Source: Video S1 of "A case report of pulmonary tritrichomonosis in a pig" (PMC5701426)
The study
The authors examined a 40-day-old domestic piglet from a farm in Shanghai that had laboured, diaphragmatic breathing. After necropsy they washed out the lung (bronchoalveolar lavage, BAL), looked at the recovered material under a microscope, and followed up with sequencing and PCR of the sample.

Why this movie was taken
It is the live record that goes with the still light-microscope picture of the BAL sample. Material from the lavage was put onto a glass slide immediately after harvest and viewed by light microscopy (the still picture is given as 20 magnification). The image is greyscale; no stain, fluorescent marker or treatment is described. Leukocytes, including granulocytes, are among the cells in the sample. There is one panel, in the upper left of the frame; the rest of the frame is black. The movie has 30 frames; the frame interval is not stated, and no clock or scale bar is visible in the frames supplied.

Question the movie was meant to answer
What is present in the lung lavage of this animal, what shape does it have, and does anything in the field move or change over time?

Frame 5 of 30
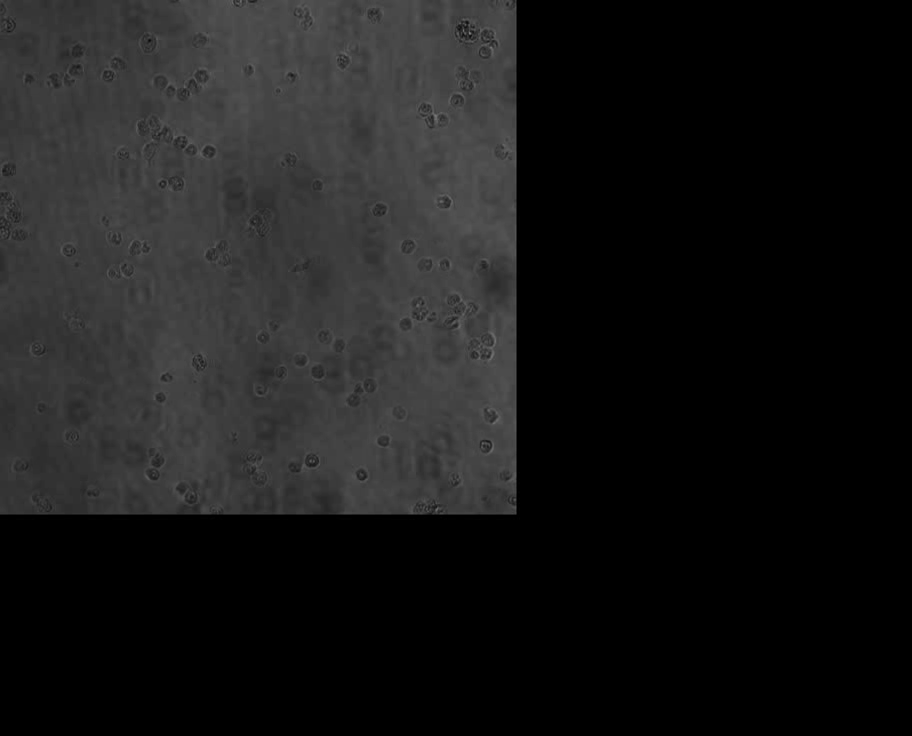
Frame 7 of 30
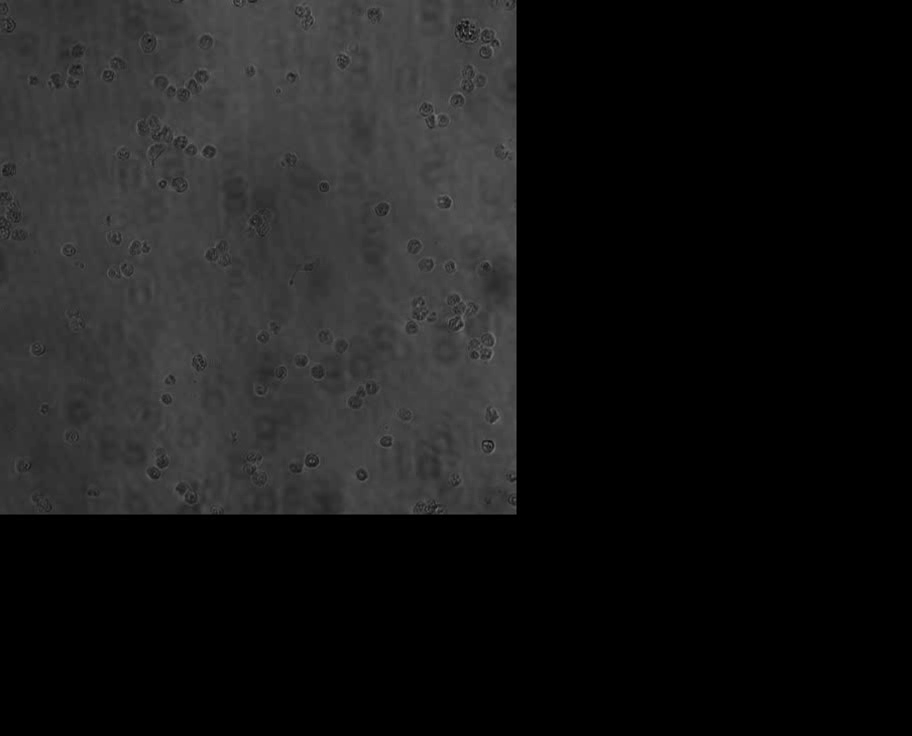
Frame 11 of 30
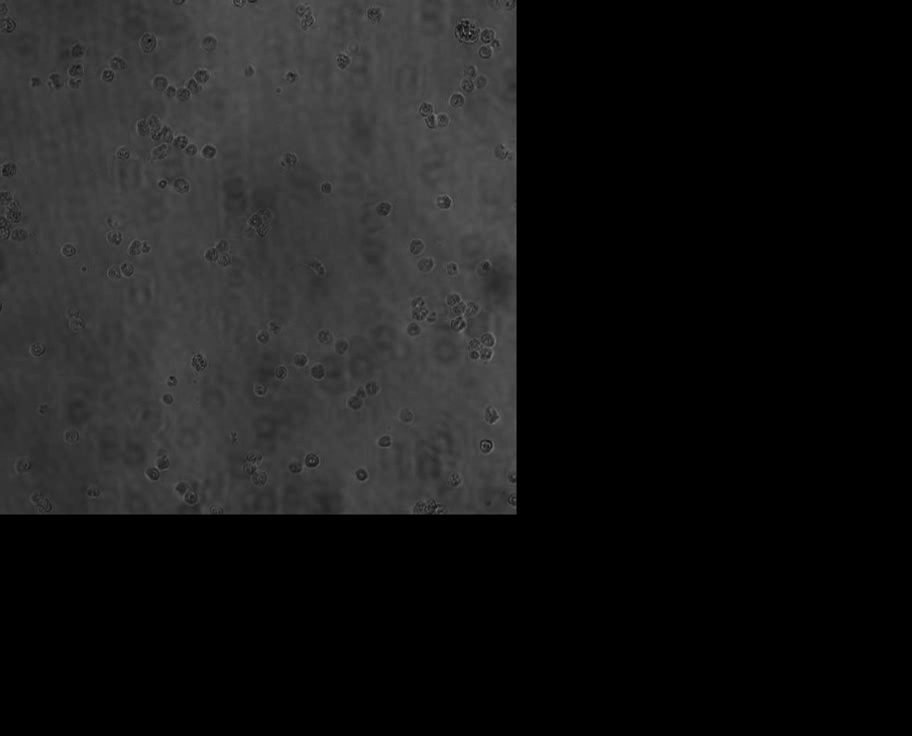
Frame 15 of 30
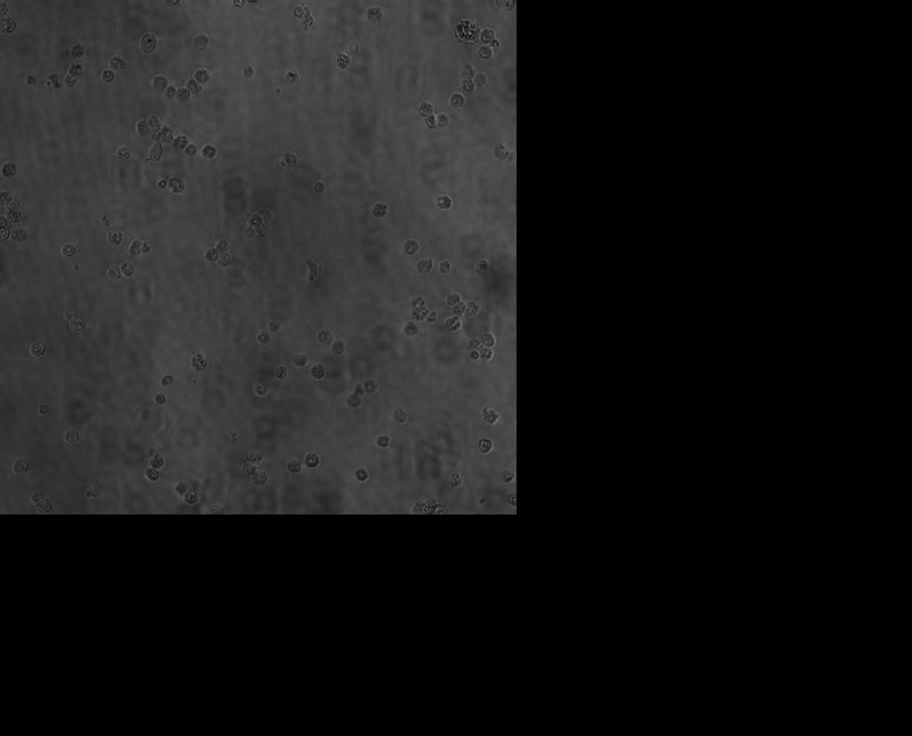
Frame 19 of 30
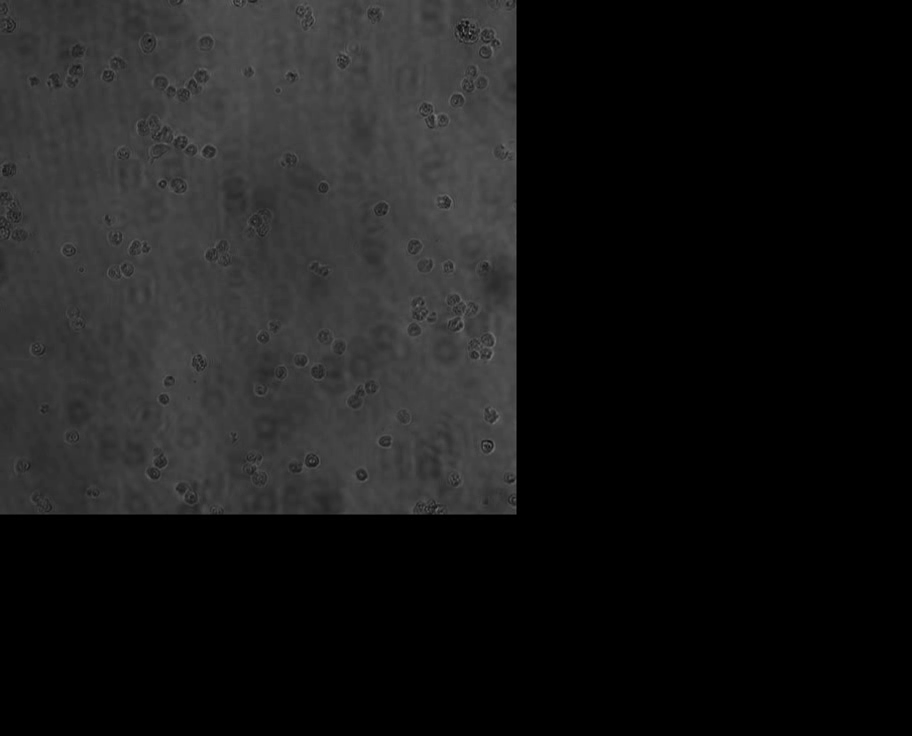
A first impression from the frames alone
Turning comes in bouts: a near-stall, an apparently speeding clockwise rotation, a sudden stop, then a slight reversal. Seen: the long axis stays within a shallow range of horizontal from about frame 2 to 10. It then turns clockwise, passing similar oblique poses near frames 11, 20 and 26 and upright poses near frames 13-14, 22-23 and 27. By eye, a half-turn shortens from about nine frames to about five or six. The cell then stands upright in frames 27-29 and tilts back slightly in frame 30. Loose leukocytes rock less over the same period, so turning speeds up while flow dies away, the opposite of passive rotation. Inference: an internal motor switching between states, or a cell that briefly sticks to the glass. The notes describe steady turning with a late pause; an early stall and acceleration are additional. The frame interval is unknown and the poses are estimated by eye, so aliasing could produce the apparent rate or direction.

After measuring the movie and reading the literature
One lung parasite turns unevenly, then pauses
In a short clip of pig lung fluid, the one free-lying flagellated parasite wavers with little net turning, then turns clockwise a little more than once at an uneven rate and pauses, while none of 12 loose white blood cells around it turns.

What could not be shown comes first. There is one movie, one free parasite and no frame interval, so nothing can be replicated or put in seconds. The claimed speeding-up is fragile: the trend is significant in the first analysis (rho 0.48, p 0.024), but p runs from 0.018 to 0.080 across four other settings, and it disappears when the two largest steps are dropped (p 0.13) or when only steps 15-26 are used (p 0.74).

The turning itself is real in that one cell. The piglet's lung fluid shows two live flagellates among leukocytes. One is lodged against a clump and only rocks. The other lies free near the centre. Its body axis has almost no net rotation in frames 2-10 and then turns clockwise at about 23 degrees per frame to frame 27. Image-to-image registration, which recovered 24 of 24 synthetic rotations, adds up to about 420 degrees between frames 5 and 27. It then reads nearly zero for two steps, a clear pause.

The early phase is not a stall, because the long dark-tipped flagellum swings about 80 degrees one way and partly back. The closing reversal is insecure: two methods disagree and the cell jumps aside in that step.

Self-driven turning is the best reading. Tracked the same way, 0 of 12 loose leukocytes turn (net within 10 degrees), although they slosh back and forth. The parasite's turning has no same-frame relation to their speed or direction. Against this, its position drifts partly with the fluid, and turning correlates negatively with the speed of two neighbours one or two frames off (down to -0.62, uncorrected). Round leukocytes are not a perfect stand-in for a rod. The cause remains untested: the beat is unresolved, a switching internal motor over-reads one sequence, and sticking cannot be judged because the fluid is nearly still during the pause.

The record is weak. The AVI is 75 kb and many blocks around the cell do not update. Figure 1 is the same field at about frame 7 with body and flagellum intact, so some odd early poses are compression. Tilt may also distort the rate.

The paper calls the parasites 'active' and reports no rotation; Figure 2 is a gel. The nearest paper opened describes trichomonad movement as run-and-tumble-like (PMC8630684), citing a T. foetus propulsion study I could not open. What is left as new is one cell's rotation record: an ordinary example.

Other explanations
Passive rotation by flow: against, 0 of 12 leukocytes turn, no same-frame correlation with speed (-0.02) or signed velocity (-0.08); for, lagged negative correlations beside two neighbours, and no inert rod to compare. About 0.08.
Discrete motor-state switching: for, slow/medium/fast/stop groups; against, groups chosen afterwards, one sequence, no trend within steps 15-26. About 0.1.
Brief sticking as the cause of the pause: centroid held within about 0.5 px in frames 27-29, but flow is nearly nil too, so untestable. About 0.3 for the pause only.
Apparent rate change from tilt or compression: for, low elongation and unchanged blocks, fragile trend; against, smooth 15-30 deg steps at frames 15-22. About 0.35 as a major contributor.
Aliasing of body turning: against, smooth poses and the dark tip moving round the same way in frames 6-18; not excluded without the interval. About 0.07. The flagellar beat itself is probably undersampled.

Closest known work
Nearest opened: PMC8630684. It states, citing Lenaghan 2014 and Tung 2015, that trichomonad flagella have multiple beating motions similar to run-and-tumble, with abrupt large reorientations; it also reports flagellar swellings in 2-5% of T. foetus, possibly the dark tip here (inference). Same: organism group and irregular reorientation. Left as new: only a frame-by-frame rotation record of one porcine lung cell.
PMC4364588 (opened): T. foetus moves forward, unlike Giardia's falling leaf; nothing on turning in place.
PMC3928946 (Lenaghan 2014, T. foetus propulsion): attempted, not in the collection; a possible full precedent, untested.
PMC9068220 (not opened, abstract): active turning of Phytophthora zoospores by flagella; different organism.
PMC4354980 (not opened, abstract): episodic rolling and transient attachment in sperm; different cell.

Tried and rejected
Axis-only unwrapping misassigns the 22->23 step near 90 deg, so head/tail cues and registration were used. Dark-spot detection is reliable in about six frames and its control regions contained leukocytes. Automatic axis of the second parasite was contaminated by neighbours. Smooth acceleration rejected after robustness tests. Secure final reversal rejected. True stall rejected. An earlier control that used one moving leukocyte and gave up to 15 deg was replaced by 12 tracked, recentred leukocytes. First crop missed the cell.

